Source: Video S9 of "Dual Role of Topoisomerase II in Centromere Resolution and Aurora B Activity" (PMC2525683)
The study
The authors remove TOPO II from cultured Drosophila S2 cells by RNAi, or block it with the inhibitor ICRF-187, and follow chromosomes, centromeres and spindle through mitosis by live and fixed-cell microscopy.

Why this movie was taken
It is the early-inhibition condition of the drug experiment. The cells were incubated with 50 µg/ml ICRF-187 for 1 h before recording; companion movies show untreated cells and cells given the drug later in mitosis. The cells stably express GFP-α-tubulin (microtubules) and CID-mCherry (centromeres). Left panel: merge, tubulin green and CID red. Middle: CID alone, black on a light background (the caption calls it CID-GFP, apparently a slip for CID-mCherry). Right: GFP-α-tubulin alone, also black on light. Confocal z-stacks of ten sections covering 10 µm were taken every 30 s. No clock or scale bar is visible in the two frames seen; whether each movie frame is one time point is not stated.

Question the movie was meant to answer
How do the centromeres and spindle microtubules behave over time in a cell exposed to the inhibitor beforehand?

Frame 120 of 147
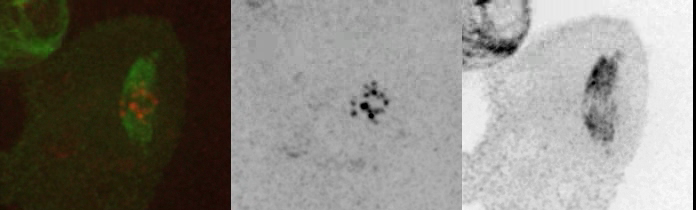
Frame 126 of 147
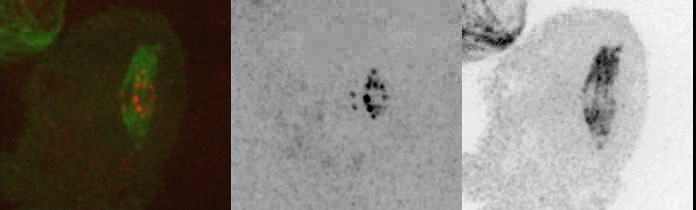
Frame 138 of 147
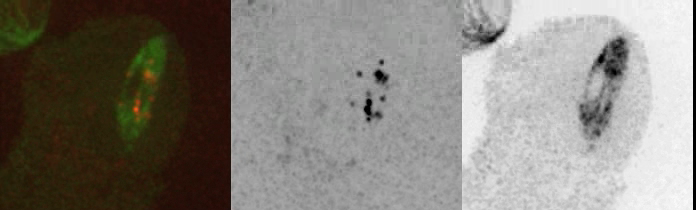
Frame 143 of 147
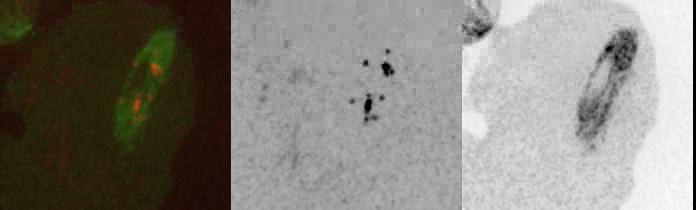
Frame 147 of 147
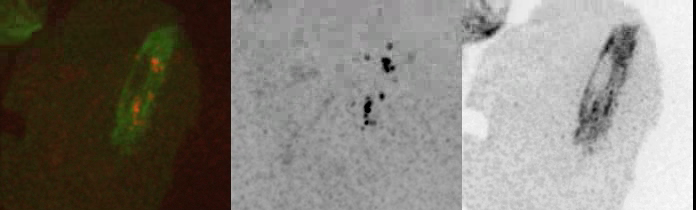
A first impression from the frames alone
Slow centromere parting without anaphase A: possible cohesion fatigue rather than triggered anaphase. Seen: after a long hold with no plate, the CID ring opens gradually into two groups while the spindle elongates. Neither group gains on its pole, there is no abrupt onset, no dense midzone band forms and no furrow appears by the end. Known: chromosomes held for a long time under spindle tension can lose cohesion without checkpoint satisfaction (cohesion fatigue, described in other cells), and losing the sister links lets a spindle lengthen. Inference: the sisters may have been pulled apart mechanically while the cell was still biochemically in prometaphase or metaphase. A true anaphase with entangled arms resisting poleward movement remains an equal or better alternative.

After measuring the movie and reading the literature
Drug-treated chromosomes part without approaching the poles
In one fly cell given a topoisomerase II blocker, the centromeres split into two groups that ride apart on a lengthening spindle without nearing the poles; the parting has a definite start, which leans towards a hindered anaphase over slow loss of cohesion, but the movie carries no marker that could decide.

No test in this movie can decide between cohesion fatigue and triggered anaphase: cyclin B, cohesin cleavage and DNA were not imaged. What follows is one cell and one event.

After more than an hour without a metaphase plate, this pretreated cell's centromeres open into two groups while the spindle lengthens. The main geometric claim holds. From frame 132 to 147 the spindle grows 2.4 px/frame and the groups part by 1.7 px/frame, yet 0 of 2 groups approaches its pole; one gap is constant, the other widens slightly. The same measurement finds both groups of the one control moving poleward at about 2 px/frame. The midzone stays weak and no furrow appears.

The claim of no onset does not hold. Group separation is nearly flat to frame 104, creeps after the recording join at 105, then speeds up about fivefold at frame 132.5, beside a break in spindle length at 131.5. The one pair that could be followed is flat, then opens from frame 127.5. The published anaphase onset for this cell falls, by my reading of Fig 4C, at about frame 126. Against a clean trigger, pair and group breaks differ by 2.5 minutes, the group creeps first, and opening is about five times slower than control after scaling.

The later-drug companion cell helps only partly. Its microtubules remodel into an exit-like array with pole gaps not shortening in frames 30-45, so exit under this drug need not bring immediate poleward movement. But its centromeres hardly part in that interval, and one gap shortens later.

Entanglement is a reasonable cause but is inferred. The source reports bridges with ICRF-187 and, after RNAi, low cyclin B in bridged anaphases. Fatigue in human cells is partial and uncoordinated, and in one report many chromosomes reach the poles. Fixed gaps do not match that, so fatigue would also need residual tangling.

The tubulin keeps fatigue alive. In control, peak intensity has nearly halved by eight minutes; here it falls about 15%, with a small late midzone rise. That may be slow exit or no exit.

I put hindered anaphase at about 60%, fatigue at 18%, a mixture at 15% and mechanical stretching at 7%. The paper shows this cell only to one minute after its labelled onset and describes poleward segregation. The sustained lack of pole approach is not reported in what I read, but it is a modest addition to known effects of TOPO II loss.

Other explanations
1. Cohesion fatigue in a cell still biochemically in (pro)metaphase, about 18%. FOR: over 60 min without a plate, creep from f105, pair opening before the spindle-length break, spindle tubulin still metaphase-like for minutes after parting. AGAINST: human cohesion fatigue is described as partial and uncoordinated, with some sisters still paired at the equator, and in proTAME many chromosomes move to the poles (PMC3149067, PMC3492190). Here neither group nears a pole, and onset is within 2.5 min for the one pair and the group; with one pair, synchrony across pairs is untested.
2. Mixed: fatigue or stretching of entangled centromeres from f105, then anaphase at f127-132, about 15%. Fits the two-slope curve and the 2.5 min offset, but the creep begins at a join and the readable pair does not creep.
3. Mechanical: elongation carries syntelic whole chromosomes apart without loss of sister links, about 7%. The source reports mostly syntelic chromosomes, so group parting need not be sister parting; but the one readable bioriented pair opens from 12 to 47 px.
4. Rotation, focus or splice artefact: rejected for the main event. Length and separation rise about 1.6 and 3 fold within one continuous segment while gaps do not shorten. Not rejected for the creep.

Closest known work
Nearest opened: PMC2525683 (source), the same cell, called anaphase; it does not measure pole gaps or later times. PMC3149067 (opened in passages): sister parting in human cells held at metaphase; same long mitosis, but partial, uncoordinated, with scattering. PMC3492190 (opened in passages): proTAME cohesion fatigue in HeLa; chromosomes leave the plate and go to poles, cyclin B destruction stops; here there is no plate, no pole approach and no cyclin B data. PMC4686863 (abstract only): ICRF-193-treated PICH-/- avian cells, sister non-disjunction in anaphase. PMC6168270 (abstract only): disjunction seen only with >80% cohesin loss. Daum 2011 (Curr Biol) seen only as a citation. A search for a Drosophila fatigue case returned none. Left as new: only the measured fixed pole gaps during parting, in one cell.

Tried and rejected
First segmentations split the spindle into halves and clipped the top pole; those length and gap values were replaced by a check. Right-edge pair tracking merged spots and was dropped, leaving one pair. RAD21-depleted S12: limited centromere movement for ~50 min then collapse to one main mass; no tubulin, so no test of spindle lengthening after cohesion loss. S5 and S6 end too soon after onset. S8 separation is noisy, with few centromeres and an off-spindle pair masked; my earlier draft leaned on it too heavily as proof of exit without anaphase A.

